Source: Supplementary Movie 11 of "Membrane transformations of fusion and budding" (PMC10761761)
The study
The authors review live super-resolution (STED) imaging of exocytosis and endocytosis in bovine adrenal chromaffin cells in primary culture. Cells are generally stimulated with a 1-s depolarization through a whole-cell patch pipette.

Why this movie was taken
It is one of the examples of plasma membrane shape during endocytosis. Green is PH-G, a fluorescent PH domain that binds PtdIns(4,5)P2 and labels the cytosol-facing leaflet of the plasma membrane. Red is Atto 532 (A532), a cell-impermeable dye in the bath that reports the extracellular solution and spaces it can enter. Panels, top to bottom: green, red, merge. The view is a single XZ (vertical) plane at the cell-bottom membrane, with the thin bath layer and the unseen coverslip below. Frame width is 1.3 µm (the unit is garbled in the source file). Playback is 3 times real time; frame interval and time of stimulation are not given, and no clock is printed.

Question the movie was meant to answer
Does the shape of the plasma membrane change at this spot over time, and what happens to the bath dye next to it?

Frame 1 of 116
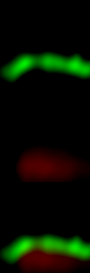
The chromaffin cell's basal plasma membrane is seen here edge-on, with cytosol above it and a thin film of bath between it and the coverslip below. PH-G binds PtdIns(4,5)P2 on the cytosolic leaflet, so it traces the membrane from inside, while A532 cannot cross the bilayer and marks only space open to the bath, or space that was open when the dye entered. In these cells, depolarization opens calcium channels, granules fuse and release catecholamine, and endocytosis then retrieves membrane. Other work indicates that retrieval can bend flat membrane into a Λ-shaped and then an Ω-shaped pit, with actin pulling and dynamin constricting the neck, or can close an Ω left by fusion. The two probes together test whether this patch changes shape and whether dye follows it.

At present the membrane is a continuous, gently arched sheet, with no distinct pit or Ω profile rising into the cytosol. A532 fills the shallow space beneath the arch and fades toward the flanks, where the membrane probably lies closer to the glass. PH-G is weaker at one point near the crest, where faint dye signal overlaps it. This could reflect locally sparse PtdIns(4,5)P2 or blur across a thin membrane; it does not by itself show a pore.

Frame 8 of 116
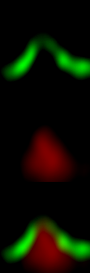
The plasma membrane is now being pulled or pushed inward, turning from a shallow arch into a Λ-shaped pit. It stayed nearly flat for most of this interval, then its centre rose steeply over the last two or three frames, by about 0.3 µm if the vertical scale matches the horizontal. The flanks stayed low, so this is local bending rather than the cell lifting off the glass. A532 followed the apex and brightened, as expected when bath fills a deepening pit with a wide-open mouth. The pit grew from flat membrane, with no round dye-filled profile appearing first, which argues against a collapsing fused granule. Actin-dependent pulling is the likely force, though actin is not labelled.

The first weak point in PH-G largely evened out; a new gap then formed near the centre just before the rise and remains dim at the apex. PtdIns(4,5)P2 may be sparse there, or the thin, fast-moving tip may be undersampled. The dye stays beneath the apex, giving no clear sign of a break.

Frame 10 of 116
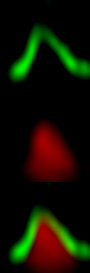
The cell is still deepening the Λ-shaped pit. The apex climbs roughly another 0.15 µm, slightly less in the second step than in the first, while the bases of both walls stay low, so the inward force remains focused on the tip. The side walls straighten, one becoming steeper than the other. This tent-like profile fits pulling at a point, probably by actin, better than a rounded coat bending the membrane. The longer contour needs extra membrane: the edge of the steeper flank shifts toward the pit, perhaps as membrane slides in, though PH-G could also be fading there.

PH-G partly refills the apex, so the earlier dimming was probably temporary dilution of PtdIns(4,5)P2 or undersampling of a moving tip; a lasting break is now less likely. A532 rises with the apex and brightens most near it, as expected for a larger bath-filled space. The mouth remains wide, with no neck or Ω profile, so the pit is still open to the bath.

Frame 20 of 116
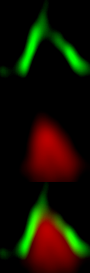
The Λ-shaped pit is now mostly holding its shape, as if the inward pull and membrane tension nearly balance. The body of the pit, reported by A532, rises by only about 0.1 µm, much slower than the initial invagination. The tip sharpens gradually, then at the end a thin, dim PH-G spike extends about 0.3 µm into the cytosol, continuous with the steeper wall. A point force, probably from actin, could draw out such a tether. A532 does not visibly fill it, so any lumen is probably too narrow to resolve. It could also be separate PH-G-bearing membrane overlapping the tip, since faint signal lay above the pit earlier.

PH-G thins on the shallower wall just below the apex, almost to a gap, then partly recovers. Dye does not spill into the cytosol there, supporting sparse PtdIns(4,5)P2 or poor sampling over a break. The bulky base of the steeper wall shrinks toward the pit, consistent with membrane being drawn in, but the mouth has not narrowed and there is no Ω neck.

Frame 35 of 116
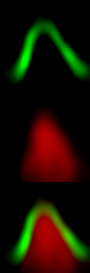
The Λ-shaped pit persists and deepens slightly, while its tip changes from pointed to rounded. A532 dips a little, then ends roughly 0.1 µm farther into the cell, with most of that gain late. The mouth stays wide, with no neck, so the pit has not progressed toward an Ω and remains open to the bath.

The spike at the tip disappears within a few frames, returns, shortens and is gone again, leaving a smooth dome. It is therefore not a stable tether. Its return begins as faint PH-G deeper in the cell, separate from the tip, which then joins it. Intermittent actin pulling could draw out and release such a thin protrusion, but this order fits separate PH-G-bearing membrane, or a tether swinging into the plane, at least as well.

As the first spike shortens, PH-G on the shallower wall thins almost to a gap a second time, with A532 overlapping it, then refills within two frames and stays continuous across wall and apex. Dye does not spread into the cytosol, so sparse PtdIns(4,5)P2 or poor sampling again fits better than a break. PH-G also returns at the steeper wall's base, so its earlier shrinkage is weak evidence that membrane was drawn into the pit.

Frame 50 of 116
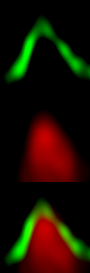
The Λ-shaped pit is holding in place rather than progressing. Its apex stays near the same height, and A532 settles back by roughly 0.05 µm, so the late deepening noted earlier was probably a fluctuation around a balance between inward pull and membrane tension. The tip returns from a dome to a blunt point, suggesting that the force, probably from actin, is refocusing there, although no long spike is drawn out.

PH-G thins progressively on the shallower wall just below the apex, almost to a gap, then partly refills. The same stretch thinned earlier, so PtdIns(4,5)P2 may be repeatedly sparse there, or this membrane may tilt or move out of the imaged plane. Faint A532 overlaps the thin spot but does not spread into the cytosol, which fits optical blur across the membrane better than rupture. The steeper wall's base remains splayed and the dye-filled mouth wide, so no neck is forming and the pit stays open to the bath.

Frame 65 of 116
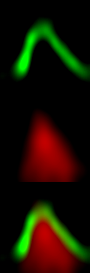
The Λ-shaped pit is still held open, but its depth fluctuates. Early on its inner apex moves about 0.06 µm farther into the cell and A532 reaches its highest total so far. The pit holds there for about ten frames, then drops back by about 0.09 µm over the last two, with A532 falling about 15%. The flanks barely move in that final step, so the pit itself relaxes rather than the cell shifting. It ends near its starting depth with a wide mouth and no Ω neck: inward pull and membrane tension still roughly balance, but one of them evidently varies.

A short PH-G spike, roughly 0.1 µm long, grows from the tip as the pit deepens and is gone a few frames before it relaxes. Nothing lies above the tip beforehand, so this one looks drawn out of the pit, which favours intermittent point pulling, probably by actin. In this group's recordings, similar spikes of 100 to 500 nm come and go at growing Λ tips, with F-actin attached (PMC9237132); actin is not labelled here.

PH-G refills the thin stretch on the shallower wall, which ends continuous, again favouring variable PtdIns(4,5)P2 or sampling over rupture. A532 narrows near the apex as the tip retracts, which is not clear evidence of constriction.

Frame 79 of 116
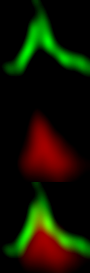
The Λ-shaped pit is being drawn to a narrow peak, and the upper walls now converge while the mouth stays wide. A short PH-G spike grows outward from the tip and fades early in the interval. A longer strand then runs about 0.3 µm from the tip out of view. It brightens first at its far end and is faintest just above the tip until the two join, so it may be adjoining membrane, or a tether moving into the plane, rather than one freshly drawn from the apex. The walls beneath it change from a dome to concave slopes, as expected when a point force, probably from actin, pulls tensed membrane. Spikes keep recurring at this tip, which fits repeated pulling there without proving it.

The resolved inner apex of PH-G drops by about 0.13 µm, yet A532 reaches nearly the same height and overlaps the merging walls. The upper lumen has therefore probably narrowed below resolution rather than the pit becoming shallower. A532 near the glass roughly halves within a few frames, before the walls converge, as both flanks rise about 0.05 µm; that early loss probably reflects a small vertical shift. Within the pit A532 dims later, by about 15%, consistent with lost volume, though bleaching could contribute. There is still no Ω head or neck, and no evidence of fission.

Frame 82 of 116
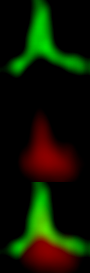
The Λ-shaped pit is remodelling into a narrow, tube-like stalk above a shallower, still open base. The walls converge progressively from the tip downward, and the two PH-G-lined membranes merge into one column. The resolved inner arch drops by about 0.13 µm, while the flanks beneath flatten outward. The former spike brightens and thickens into a stalk leaving the top of view, so it now looks like a broad inward extension of the pit rather than a thin tether.

A532 still reaches nearly its earlier height, but as a dimmer, slimmer column inside the stalk. This supports a lumen squeezed below resolution, with less dye-filled volume, rather than a pit simply flattening back. Continued pulling, probably by actin, could bring the walls together; dynamin could constrict them, but neither is labelled. A tilt of the pit relative to the imaged plane could contribute.

PH-G remains continuous with the basal membrane. No Ω head is visible, though one could lie above view, and nothing shows fission.

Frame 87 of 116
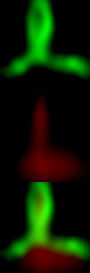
The Λ-shaped pit is becoming Ω-like: a dye-filled head is opening above a narrow neck while the base flattens toward plain basal membrane. Within the upper stalk, the PH-G-lined walls first become uneven, one brightening briefly, then separate around a dim centre. A532 fills that centre, climbing about 0.2 µm, mostly early, and ending brighter there than in the neck. Below, the walls still merge and the waist narrows to roughly 0.3 µm across, blur included, so the neck lumen is unresolved. The basal arch drops another 0.1 µm or so.

This strengthens the earlier reading that the stalk has a lumen, and makes a simple tilt less likely. Dye rises in the head while the bath below dims, so bath probably entered through a neck still open. Dynamin could be constricting the neck while actin pulls, but neither is labelled. The head's top remains out of view and PH-G still joins it to the plasma membrane, so neither a complete Ω nor fission is shown.

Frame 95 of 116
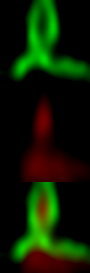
The Λ-to-Ω transition is advancing: the pit's inner end is swelling into a spindle-shaped, dye-filled head above a neck that is getting shorter rather than thinner. The PH-G-lined walls draw apart around a dark lumen that first clears as a small spot and then lengthens toward the base, while the head's outer width grows from about 0.4 to nearly 0.5 µm. The walls now merge only just above the basal membrane, so any constriction there, perhaps by dynamin, is confined to a short waist.

A532 in the head brightens by about a third and comes to outshine the basal bath. Its peak first edges deeper into the cell, then moves about 0.1 µm back toward the base as the lumen lengthens, while the neck stays dim. Bath probably still enters through a neck too narrow to resolve, since a sealed head should not gain dye, unless it is moving into the imaged plane. In this group's work, an Ω with no visible pore that still takes up A532 is counted as open (PMC9237132).

A532 tapers near the top of view, so most of the lumen may be visible, though PH-G continues beyond. PH-G also still bridges head and basal membrane, so fission is not shown.

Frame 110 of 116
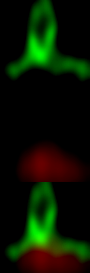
The Ω-shaped pit has probably closed: its head loses A532 while its PH-G outline and dark lumen persist. A532 first gains slightly more in the head, then falls from nearly full to almost nothing in about four frames, leaving only a faint remnant near the neck that also fades. The basal bath keeps its dye, so neither general bleaching nor loss of dye from the bath explains this. The lumen does not collapse, which argues against dye being squeezed out. PH-G in the head dims by almost a fifth as the dye goes and by about a third in all, and the basal membrane beside it dims too, so bleaching or a small shift of plane may contribute. The ring stays resolved around an empty lumen, however, so drift alone is unlikely. In this group's work, A532 loss with PH-G sustained or fading later is read as pore closure: the laser bleaches trapped dye, and bath can no longer replace it (PMC9237132).

Before the dye falls, PH-G concentrates at the neck, where the walls are tightly apposed and PtdIns(4,5)P2 may be enriched. Dynamin could be closing the pore there, but the PH-G signal does not show it; later work from this group finds that PI4P, rather than PtdIns(4,5)P2, promotes dynamin-driven closure (PMC12526769). PH-G still bridges head and basal membrane, so the vesicle has not visibly detached; a closed or dye-impermeable neck is shown better than full separation.

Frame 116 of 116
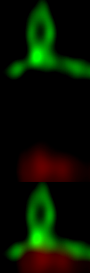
The endocytic pit ends as a closed Ω: its head settles into a compact oval and stays free of A532 beside a dye-filled bath. The absence of refilling strengthens the reading that the pore has closed and, over this interval, stays closed. The PH-G-lined walls now converge at the inner end too, making a nearly complete profile about 0.4 µm wide, though its pointed tip still touches the limit of view.

At the neck, PH-G condenses from a V along the converging walls into a compact bright spot, mostly in the first step, then narrows further. Tightly packed membrane, local PtdIns(4,5)P2 enrichment or both could explain this; dynamin may act there but is unlabelled. The basal membrane beneath flattens slightly, yet PH-G still joins it to the head, so detachment is not shown.

Overall, this patch went from nearly flat to Λ to Ω, and its lumen first held bath dye, then lost access to it.

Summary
In chromaffin cells, endocytosis retrieves membrane after exocytosis by bending the plasma membrane inward and closing it off. PH-G follows the cytosolic leaflet through PtdIns(4,5)P2, and A532 reports whether the pit lumen is open to the bath. The movie has no clock, so times are frame numbers.

The basal membrane began as a gentle arch (frame 1), then rose steeply into a wide-mouthed, dye-filled Λ just before frame 8 and over the next two frames. From about frame 20 to 65 the Λ made no net progress, fluctuating by less than about 0.1 µm as if inward pull and membrane tension were nearly balanced, while thin spikes came and went at its tip; it deepened slightly after frame 50 and relaxed at frames 63 to 65. Between frames 65 and 82 its walls converged into a stalk. By frames 87 to 95 a dye-filled head had opened above a narrow neck, making an Ω-like profile. Over frames 100 to 104 the head lost its dye but kept its outline, and it stayed dye-free to frame 116. Actin and dynamin are probable drivers, as found in this group's labelled recordings (PMC9237132), but neither is labelled here.

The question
Yes, the membrane changes shape here: nearly flat (frame 1), Λ (frames 8 to 65), stalk (frame 82), then Ω-like (frames 87 to 116). This part is answered clearly, although the head's inner tip touches the limit of view.

The dye follows the shape. A532 fills the growing Λ, persists as a slim column in the stalk and brightens in the head until about frame 98. It then disappears from the head by frame 104 while the basal bath stays labelled. PH-G in the head dims more slowly, by about a third, and still outlines the lumen. Pore closure followed by bleaching of trapped dye is the best reading, and matches this group's criterion (PMC9237132), but it is an inference: without a clock, the rate of loss cannot be compared with the known bleaching rate. This part is answered strongly rather than completely. PH-G still joins head and base at frame 116, so detachment is not shown.

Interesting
The Λ stalled for dozens of frames, then became a stalk within roughly 15. This could mean that a force or tension threshold must be crossed, or that a constricting protein arrives late. I am confident of the timing in this one pit, but not of the cause. Varying membrane tension osmotically, or imaging labelled actin and dynamin over many pits, would test it.

PH-G spikes appeared repeatedly at the tip, and the last preceded and merged into the stalk. Two, near frames 56 and 70, grew outward from the tip, as bursts of point pulling should. Others, including the last, showed PH-G at the far edge of view before joining the tip, which suits adjoining membrane or a tether entering the plane. My confidence in pulling is moderate for the first kind and low for the second. Fast volumetric imaging with labelled actin, before and after acute actin inhibition, would distinguish these.

PH-G concentrated at the neck before dye loss and condensed into a compact spot afterward. This could reflect PtdIns(4,5)P2 enrichment, or simply two membranes packed below resolution. The brightening is clear; enrichment is uncertain. If it is real, it need not be what drives closure, since this group later found that PI4P, rather than PtdIns(4,5)P2, promotes dynamin-driven pore closure (PMC12526769). Comparing PH-G with a PI4P probe and a lipid-independent membrane marker, plus labelled dynamin, would test it.

